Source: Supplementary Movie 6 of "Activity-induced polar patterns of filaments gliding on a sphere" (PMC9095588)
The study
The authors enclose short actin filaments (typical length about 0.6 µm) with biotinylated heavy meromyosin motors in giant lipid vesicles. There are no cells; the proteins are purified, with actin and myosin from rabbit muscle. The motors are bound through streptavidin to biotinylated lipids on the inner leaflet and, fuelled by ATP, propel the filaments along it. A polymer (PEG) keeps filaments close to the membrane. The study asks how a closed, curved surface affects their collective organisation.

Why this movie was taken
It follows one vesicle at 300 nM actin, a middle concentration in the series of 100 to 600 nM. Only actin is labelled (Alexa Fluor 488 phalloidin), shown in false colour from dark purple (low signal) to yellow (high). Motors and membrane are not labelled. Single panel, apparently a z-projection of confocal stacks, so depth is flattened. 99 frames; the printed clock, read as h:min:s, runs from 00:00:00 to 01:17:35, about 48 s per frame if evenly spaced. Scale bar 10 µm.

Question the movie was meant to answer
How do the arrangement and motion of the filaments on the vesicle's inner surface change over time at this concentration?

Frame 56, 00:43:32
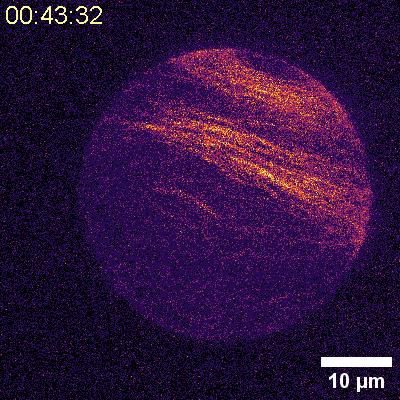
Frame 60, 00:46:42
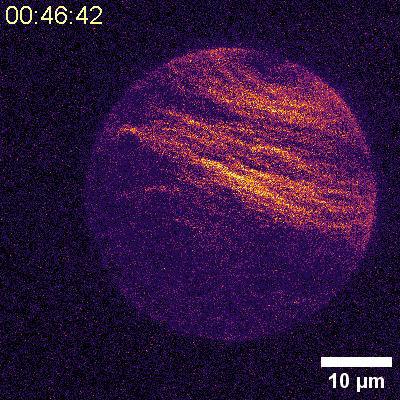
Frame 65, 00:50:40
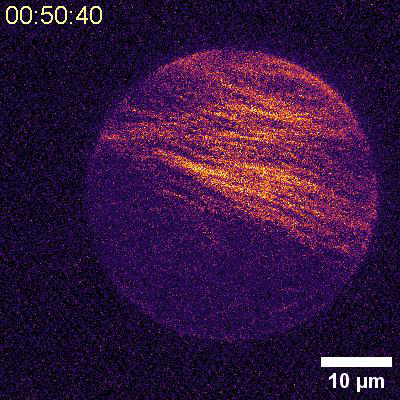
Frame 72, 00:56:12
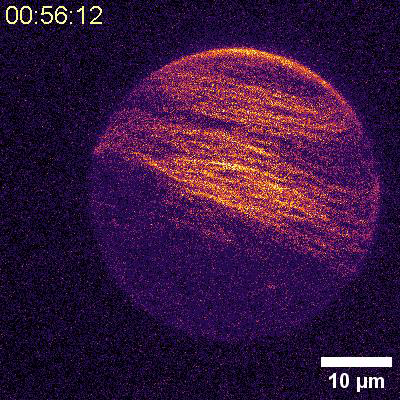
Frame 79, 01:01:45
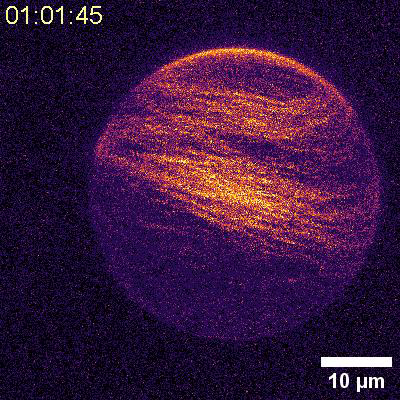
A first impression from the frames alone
Two dense bands stay distinct for over half an hour despite repeated bridging, unlike the early streams. Streams at the start join within about two minutes. From about 00:42 two bands lie side by side, are bridged almost completely near 00:50, yet separate again and remain two branches at 01:17. Something other than lack of contact must keep them apart. Opposite travel is the best guess, since filaments meeting head-on in flat assays are recruited less readily than those meeting at acute angles, and it matches the authors' caption. The bridging sheet at about 00:50 is the puzzling part: two opposite polar streams would have to interpenetrate or sort out again.

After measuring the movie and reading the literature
Opposed actin bands stay apart; gap briefly blurs
In one vesicle two actin bands stay distinct for over half an hour, though the middle of the gap fills in for a few minutes; the authors already explain this as two concentric rings circling in opposite directions, which I could not confirm independently.

The test this finding most needs, the direction each band travels, did not succeed. Lower-band texture leans leftward at frames 53-62, as the authors' arrows predict, but several upper-band lanes lean leftward too, and even dark areas gave apparent signals. Whether bridge filaments have mixed polarity cannot be tested in one colour at 48 s per frame. Opposite travel therefore rests on the authors.

What is seen, in one vesicle, is this. Short actin filaments gliding on the inside of the membrane gather into two bands with a dark gap between them. In the central third the gap is deeper than ordinary dips inside the bands in 41 of 46 frames from 54 to 99 (median contrast 0.58, against 0.17 and 0.29). It moves with the bands, from about 13 to 5 um above the disc centre.

The bridge is smaller than described. Central contrast falls to 0.15 and 0.26 in frames 65 and 66, like texture inside a band, stays shallow to frame 69, and is 0.55 at frame 70. In frames 65-66 the two ends of the gap still read 0.45-0.57. 'Repeated' bridging is weak: one further central dip at frame 83, and a one-sided narrowing at the left end in frames 76-86.

The source paper explains the separation for this same movie: two concentric vortices of opposite handedness whose opposite polarity prevents merging, with arrows in Fig. 4e. Remapping frames 58 and 77 gives nested arcs like the figure's 45 and 60 min panels. Because I set the map's orientation from the figure, this checks geometry but not direction. By the figure's 0 min arrows, the early streams that join quickly are pieces of one stream going the same way; that is inference.

The gap filling was not found in the text I read and lies between two figure panels. Fraying of adjacent bundles or projection overlap would suffice. Mixing followed by re-sorting is possible, at about one in twelve.

None of the five other movies opened shows a second concentric pair, so repetition is untestable. The nearest paper is the source itself, PMC9095588; the theory in PMC7749307 and the simulations in PMC6338466 are only related. What is left as new is a brief, partial filling of the gap, seen once.

Verdict: a mostly correct observation, already explained in the source, with a small unreported detail of unknown cause.

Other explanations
Main separation: 
(a) Bands travel the same way, or are arcs of one ring: about 0.12. For: several upper-band lanes lean left like the lower band. Against: authors' arrows and caption; nested arcs on remapping. 
(b) Jamming as in Movie 4: about 0.05. Against: no lasting defect of that kind seen between the bands; bands keep shifting and broadening. 
(c) Drift, bleaching or splicing: about 0.03. 
Bridge: 
(d) Streams interpenetrate and re-sort: about 0.12. For: the central gap is filled in frames 65-66. Against: both ends stay open and the central valley is at -9.8 to -10.2 um in frames 64-68, although that search window was preset. Filament polarity is unseen. 
(e) Far-face actin overlapped by projection: about 0.15. For: this is a z-projection. Against: nothing decisive; Fig. 4e has no panel at 50 min. 
(f) Something else: about 0.08.

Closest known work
PMC9095588 (source, opened): same vesicle, separation and explanation. What is left as new is only the transient, partial filling of the gap near 50 min. PMC7749307 (opened by passages): theory of coexisting and interconverting polar waves and nematic lanes; no sphere, no opposed rings. PMC6338466 (opened by passages): simulated microtubules form polar domains with antialigned filaments at dynamic boundaries; related sorting idea, different motors and geometry. PMC9894751: search opening only. The planar lipid-membrane study cited as ref. 17 (Sciortino and Bausch, PNAS 2021) was not found and not read.

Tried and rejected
Direction of travel by texture correlation in fixed windows, tilt-aligned lanes and vortex-axis lanes. Results conflict: in a check upper-band peaks are rightward at frames 63-70 (+14, +16 px) but leftward at 72-84 (-6, -8 px); see the 'against' list for checks. Not used as evidence of opposed motion. The idea that a different gap reopens is disfavoured by the unguided kymograph, less so by the guided measure. Exact colour-map inversion was poor (mean residual 17), so luminance was used.

